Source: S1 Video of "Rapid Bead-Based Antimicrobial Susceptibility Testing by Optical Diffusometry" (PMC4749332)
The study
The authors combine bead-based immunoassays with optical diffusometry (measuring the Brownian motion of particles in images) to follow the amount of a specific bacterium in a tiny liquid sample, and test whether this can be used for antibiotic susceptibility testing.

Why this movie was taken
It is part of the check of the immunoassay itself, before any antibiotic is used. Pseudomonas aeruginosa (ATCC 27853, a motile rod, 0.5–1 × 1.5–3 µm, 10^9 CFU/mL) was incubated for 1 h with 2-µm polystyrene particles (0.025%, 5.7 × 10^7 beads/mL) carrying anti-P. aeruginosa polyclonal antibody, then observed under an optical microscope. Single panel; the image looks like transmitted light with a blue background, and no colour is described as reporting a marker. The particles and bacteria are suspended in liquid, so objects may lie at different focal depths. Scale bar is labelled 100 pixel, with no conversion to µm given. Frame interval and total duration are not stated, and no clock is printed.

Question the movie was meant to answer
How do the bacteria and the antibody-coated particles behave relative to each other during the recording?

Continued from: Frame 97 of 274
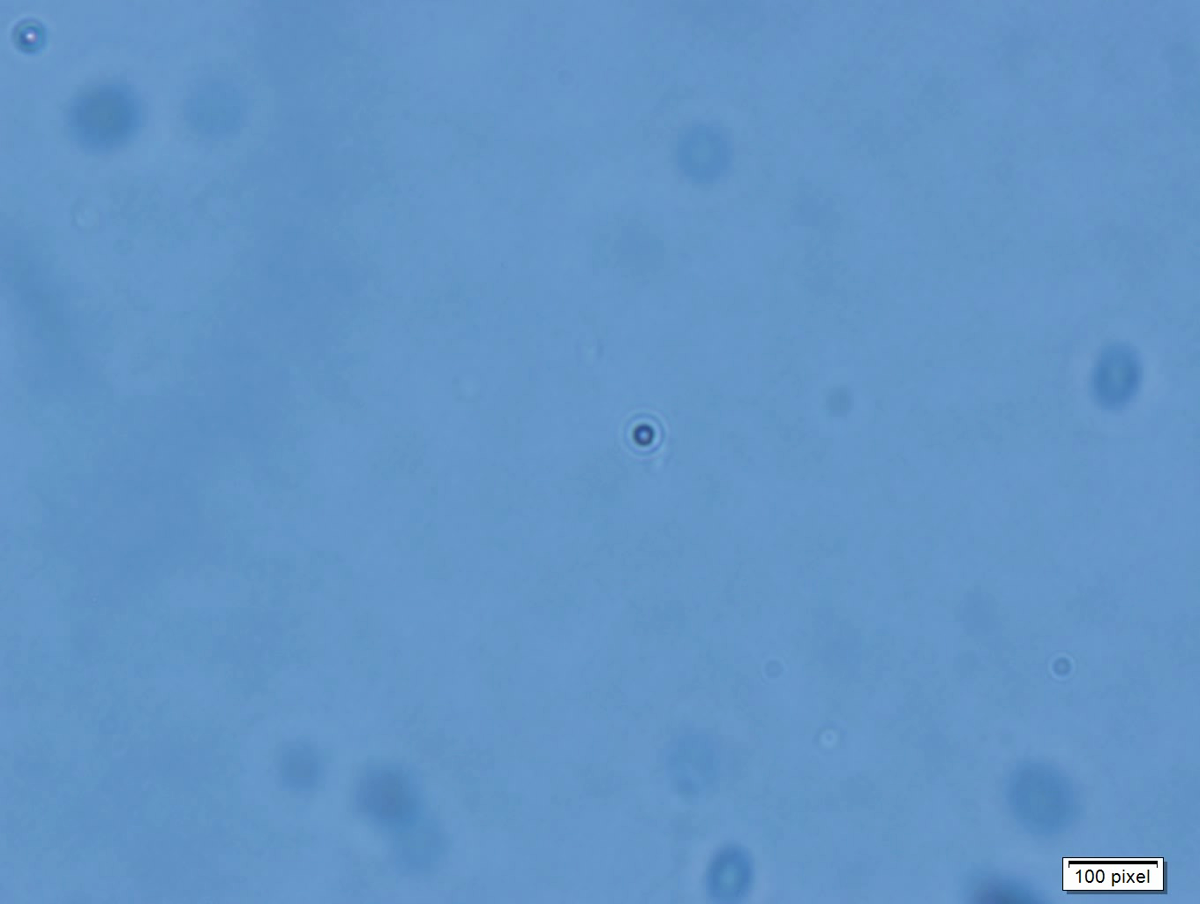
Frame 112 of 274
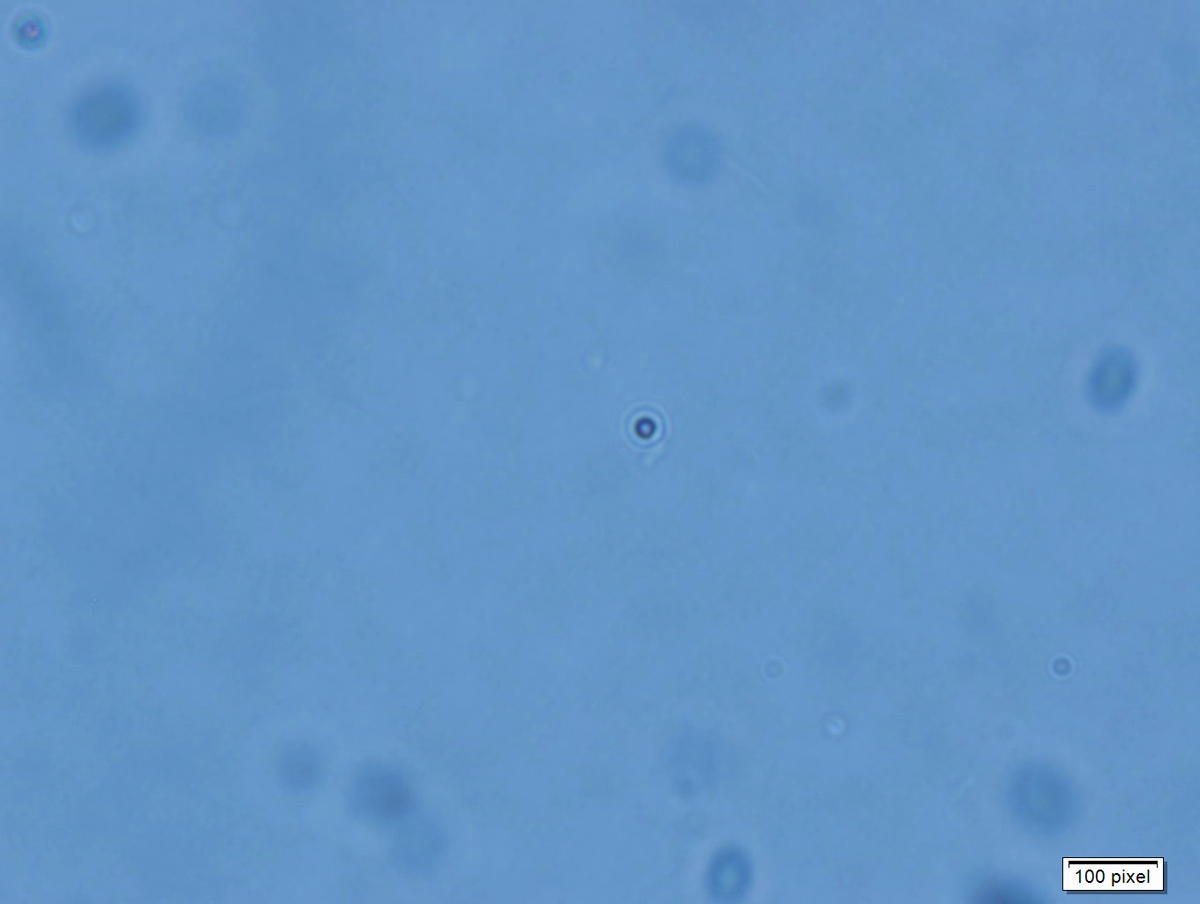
Swimming cells pass close to the beads without being caught. A rod enters from the top edge and runs straight across the upper out-of-focus bead, about two bead diameters per image, and keeps its line on the far side. It probably crossed at another depth, so the bead's antibodies never met it. A second cell begins a run in from the side edge.

The captured cell turns with its bead. The probable rod becomes a little clearer partway through and now slants beneath the bead, having moved round its edge while its outer end swung back. Thermal rotation of the complex can do this, and the bead's irregular shift of about a third of its diameter needs no flagellum.

The probable free cell near the pair looks round again and has drifted about half a bead diameter, as expected if rotational diffusion turns it between side-on and end-on, although depth could look similar. The upper bead steps sideways by a similar distance, while the far-side and corner beads change mainly in central brightness, so they are probably moving in depth. No new capture is visible.

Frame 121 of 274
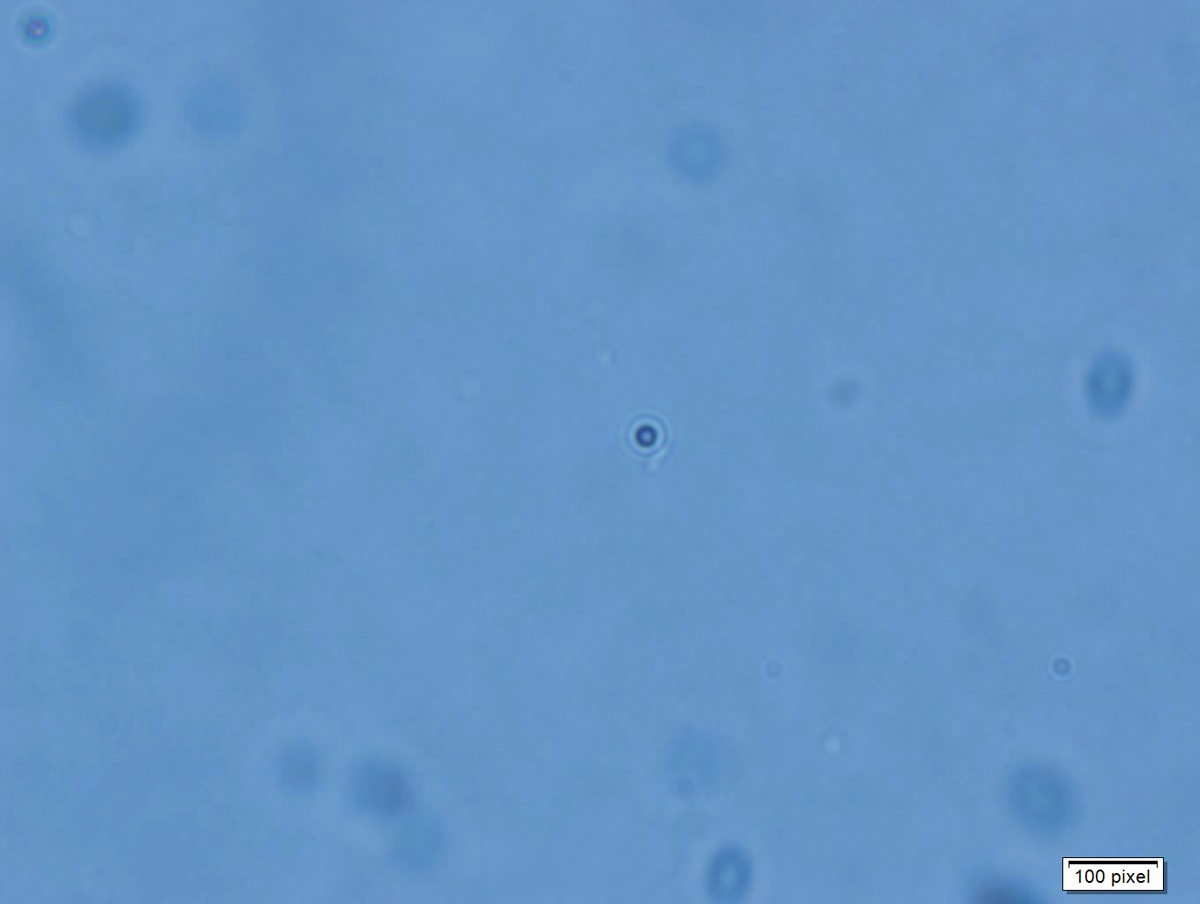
The swimmer that crossed the upper bead runs on in a nearly straight line toward the far-side bead and fades before reaching it. A second cell swims in across the open liquid and passes close beside the probable free cell, and a third leaves past the lower edge. Each moves about two bead diameters per image along its own long axis, which is swimming, not diffusion or flow, because they head in different directions at once.

The antibody bond keeps the probable rod slanted beneath its bead as the pair moves about two-fifths of a bead diameter toward the rod's side and then nearly stops. The rod's angle changes much less than before, so the turning is intermittent, as random thermal rotation would be. The bead's bright centre dims, probably because the complex has shifted slightly in depth.

The probable free cell drifts about half a bead diameter and shows no run. The dark spot, upper bead and corner bead take smaller steps in roughly one direction, so weak local flow remains possible. No new capture is visible.

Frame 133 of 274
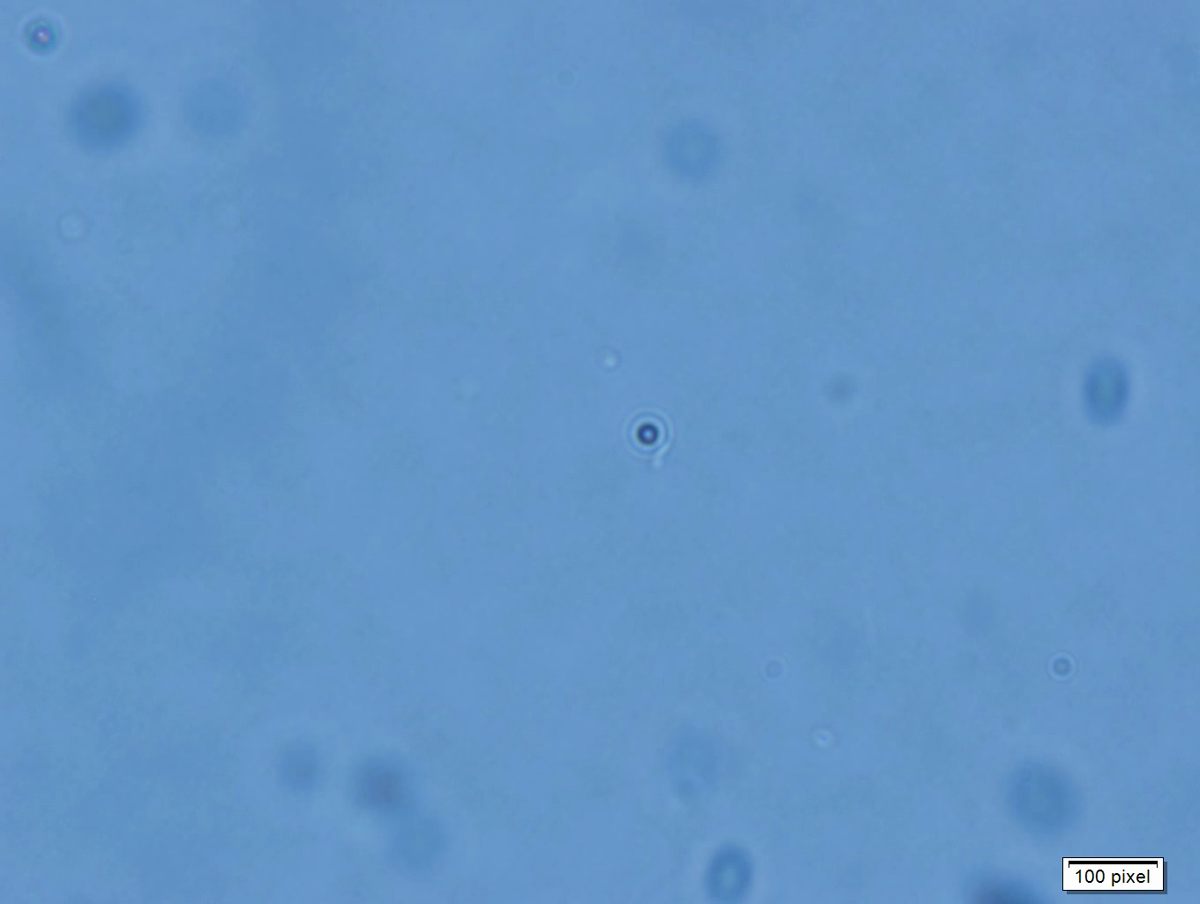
The captured pair stays bound and nearly stationary, with the bead jittering by only about a tenth of its diameter and the probable rod keeping its slanted position beneath it. The rod becomes clearer and the bead's centre brightens, so the complex has probably shifted a little in depth. Such a quiet spell suits a random walk; a flagellum pushing steadily on the bead would be expected to keep it moving or turning.

Free swimmers show what flagellar thrust does. The cell that passed the probable free cell turns upward, runs by the edge of the upper bead and leaves toward the top, while another swims down on the far-side half of the field. Neither slows or stays at a bead.

The beads argue against a shared current. The corner bead moves one way, while the upper bead and the dark spot step roughly the opposite way, mostly by less than half a bead diameter. Independent diffusion accounts for this best. Some pale bodies sharpen while others fade, probably as cells wander through the focal plane. No new capture is visible.

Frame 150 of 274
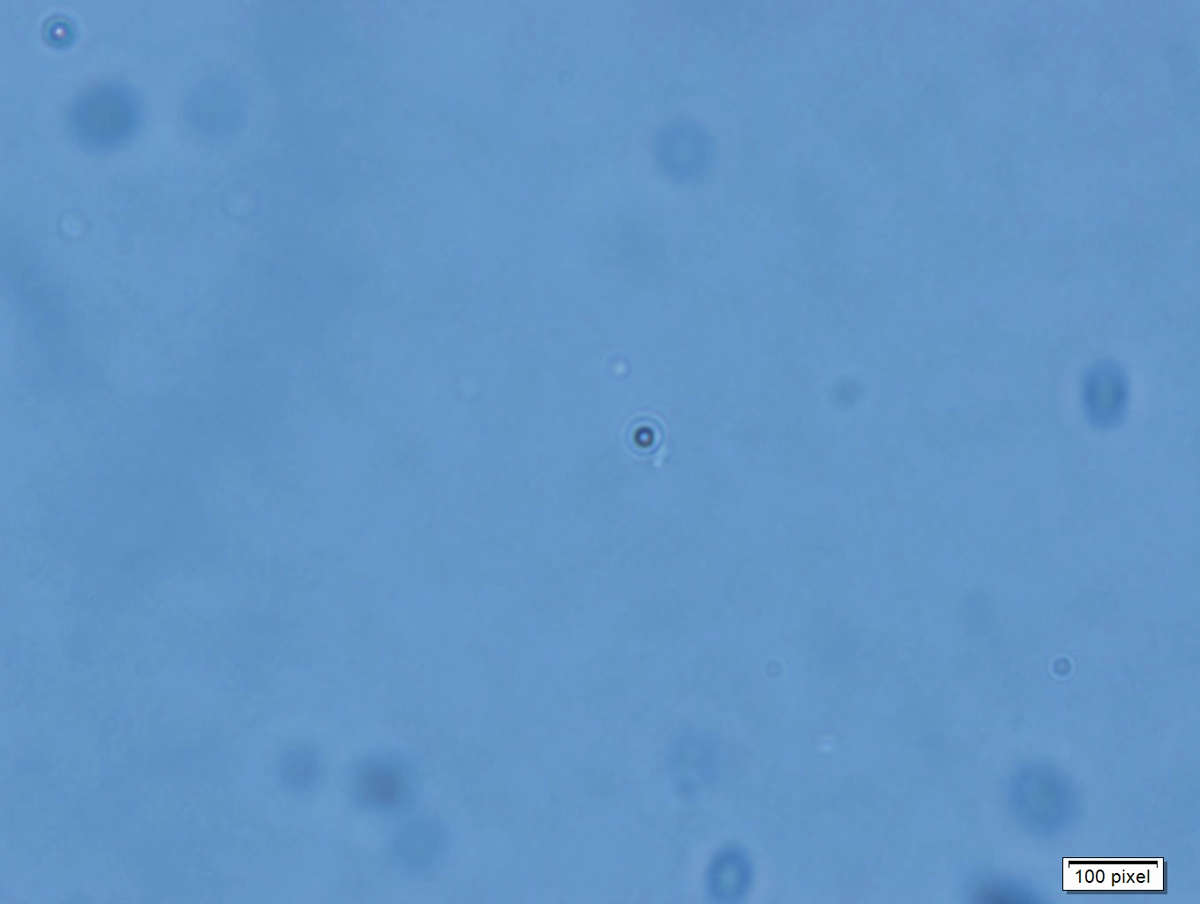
The captured pair stays bound through another quiet spell: the bead shifts by only a small fraction of its diameter, and the probable rod remains on the same side of it. The rod keeps roughly the same slant but looks shorter and slightly broken into two, most likely because the complex has tipped it in depth. At this contrast, the gap cannot be read as cell division or a second captured cell.

A free cell, meanwhile, swims straight down and out past the lower edge early in the interval, keeping its long axis along its path. It shows again that motile and captured cells share this drop.

The corner bead travels most of a bead diameter in steps that mostly keep one direction. A bead can do this by chance, and weak local flow is possible. The upper bead drifts the opposite way, so a field-wide current is still unlikely.

The probable free cell near the pair drifts toward it, mainly late in the interval, but stops more than three bead diameters away. Another pale body moves away and then back, as diffusion would produce. No new capture is visible.

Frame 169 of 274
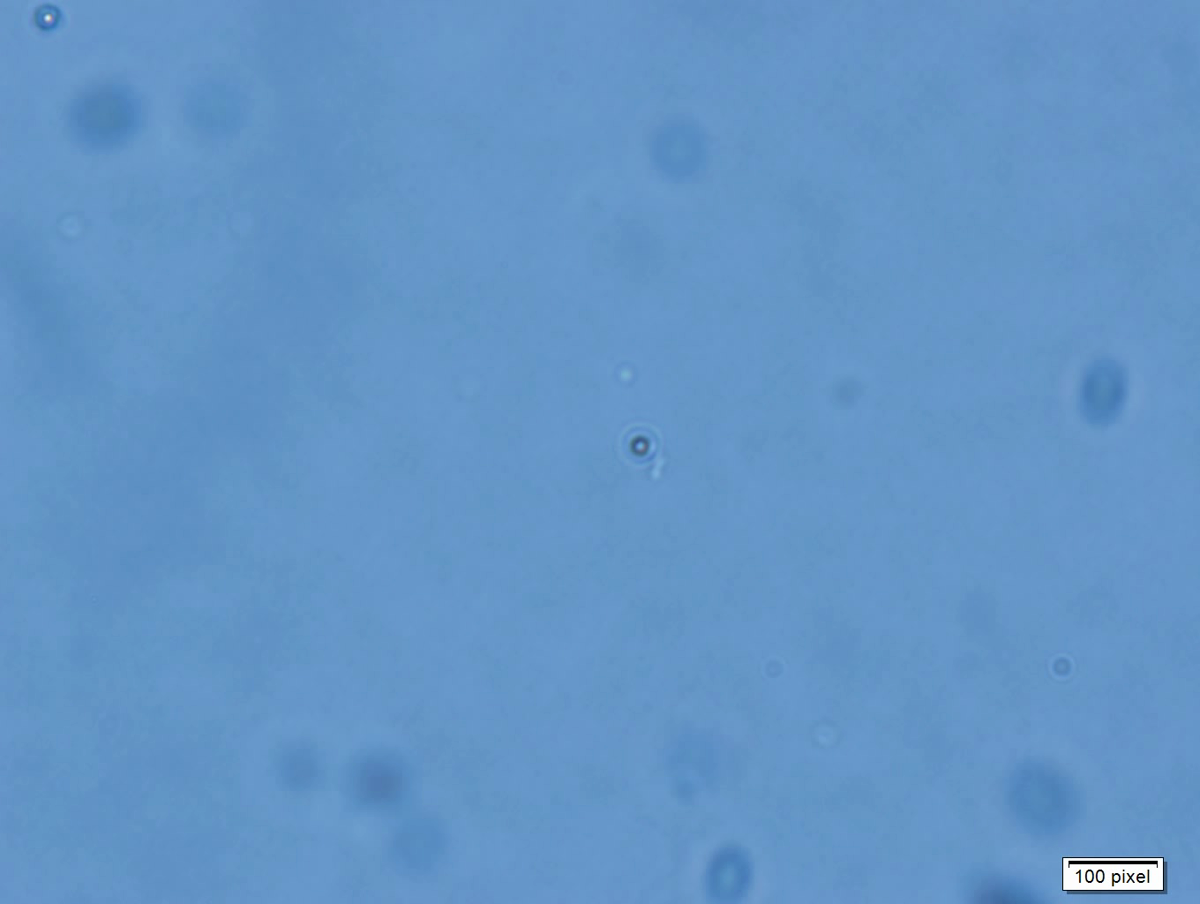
The most complete swimming run so far crosses the open liquid beside the captured pair. A faint rod travels about 24 bead diameters in a gently curved line, moving two to three bead diameters per image with its long axis along the path, and slows a few bead diameters from the upper bead. It looks round and dark there, probably because it tilts end-on. Another streak leaves past the lower edge early on, probably also a swimming cell.

The captured rod turns with its bead without coming loose. It soon looks longer and more continuous again, then stands slightly steeper, still on the same side. This supports tilt as the reason it looked short and broken before, and weakens division or a second captured cell as explanations. The bead moves about half its diameter in small steps and takes the rod with it, far less than a swimmer moves.

The probable free cell near the pair drifts a similar way without running. The corner bead heads away from them while the upper bead moves little, so diffusion still dominates the beads. No new capture is visible.

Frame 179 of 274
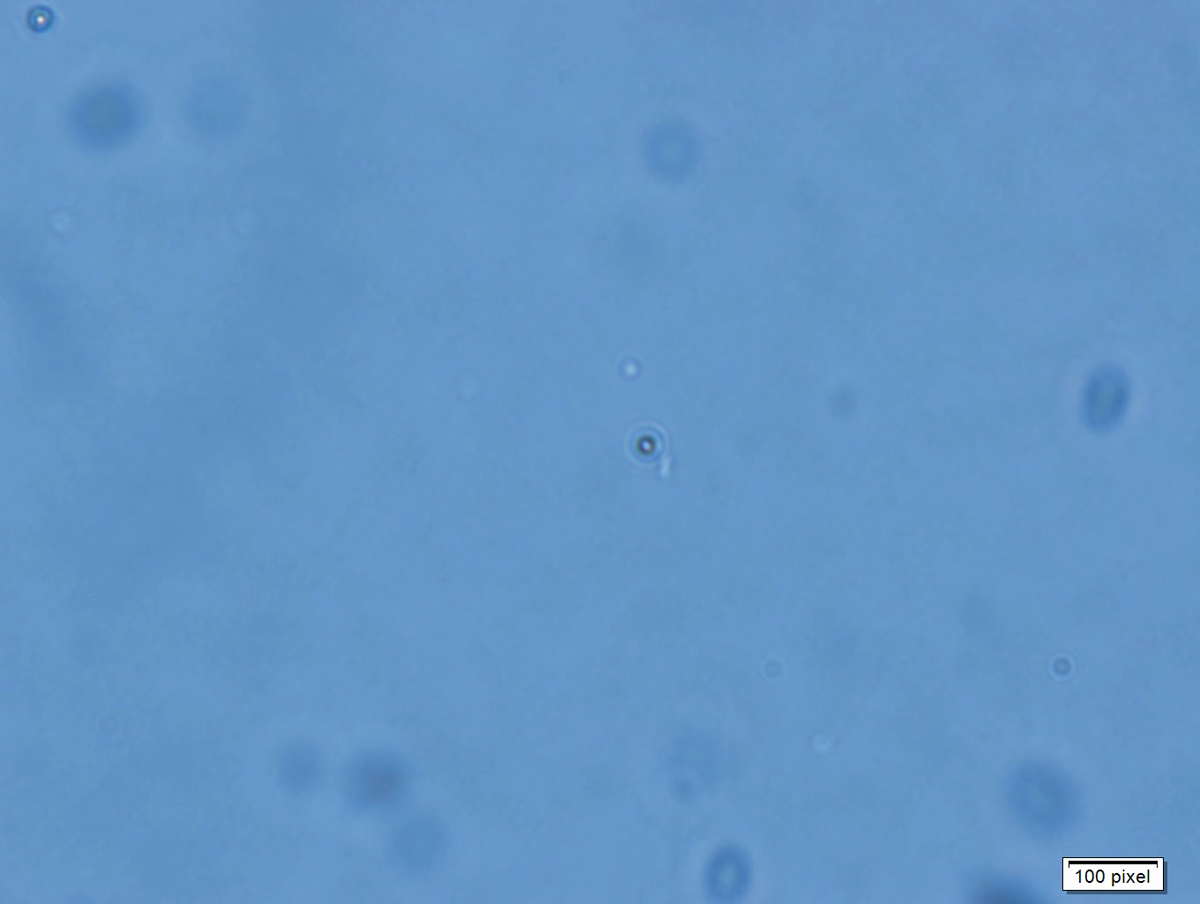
The swimmer near the upper bead reverses. It leaves from the point where it had slowed and runs back down through the open liquid, almost parallel to its incoming path, at two to three bead diameters per image. A single polar flagellum reverses a cell this way by switching its motor, with about a half-turn in direction and no tumble (PMC4817248).

The antibody link keeps the probable rod on its bead. The rod turns from a slant to nearly upright by mid-interval, before most of the bead's sideways movement. Only later does the bead step about a third of its diameter toward the rod's side, carrying the rod along. Because turning and travel are not locked together, independent thermal rotation and translation fit well, though a brief flagellar tug is not excluded.

The probable free cell follows a similar sideways path without closing on the bead, while the upper and corner beads drift the opposite way, which argues against a field-wide current. The far-side bead's elongated outline tilts slightly. A change in depth could do this, but so could rotation of a bead carrying a cell or joined to another bead. No new capture is visible.

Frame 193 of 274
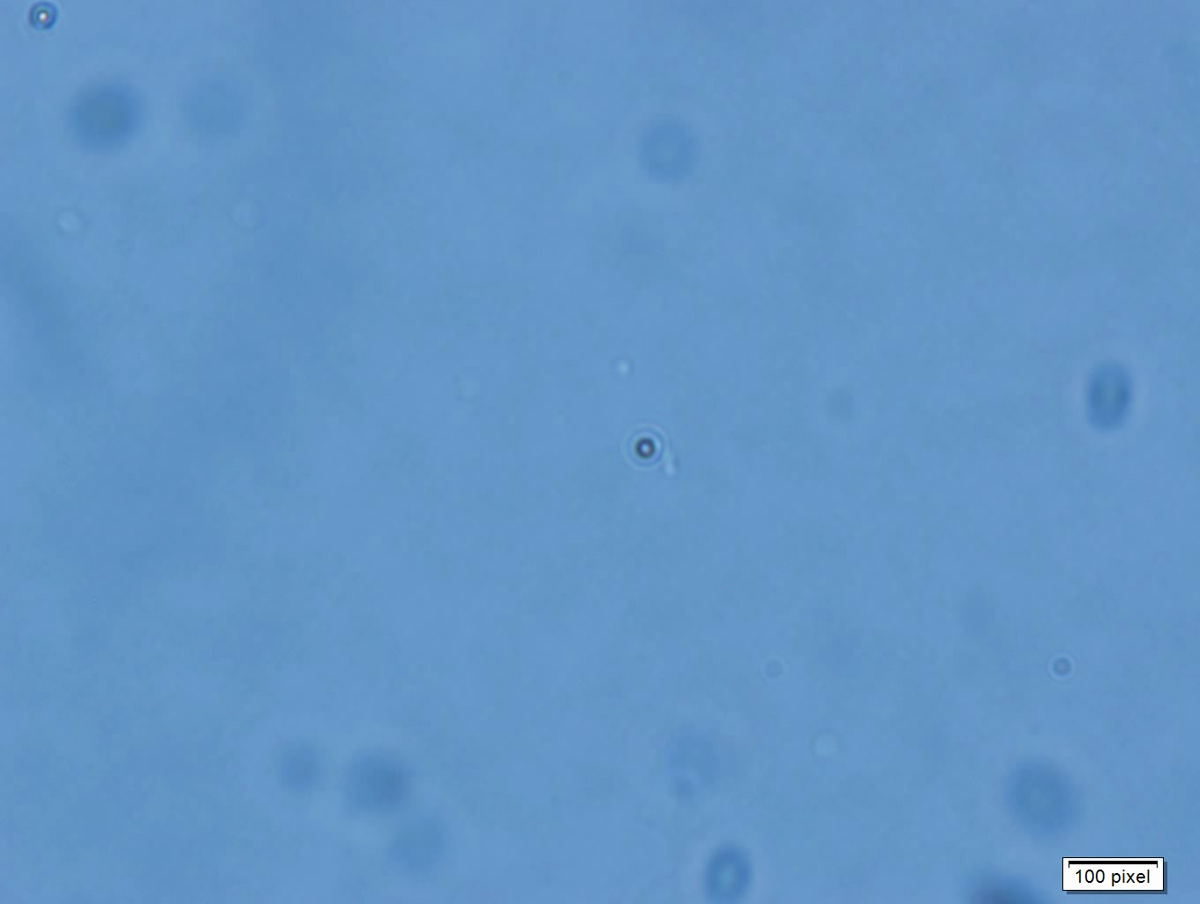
The captured rod stays put while a free cell shows its run-and-reverse swimming again. Probably the same swimmer as before, it continues away from the upper bead through the open liquid, slows, and turns back along its path around mid-interval. It is out of focus at the turn, but the rod reappears moving the opposite way within one or two images.

The antibody link holds the probable rod through a quiet spell: the bead jitters by about a tenth of its diameter while the rod stays on the same side. The rod tips from nearly upright to a slight slant, its outer end swinging away from the bead, and becomes fainter, probably by tilting in depth. Because its angle reverses instead of advancing, random thermal turning of the complex fits better than steady flagellar rotation.

The probable free cell near the pair drifts about a third of a bead diameter while the bead makes almost no net progress, which weakens the shared local flow I suggested. Its spot fades, probably as it moves in depth. The far-side bead becomes more upright; its elongation remains unexplained. No new capture is visible.

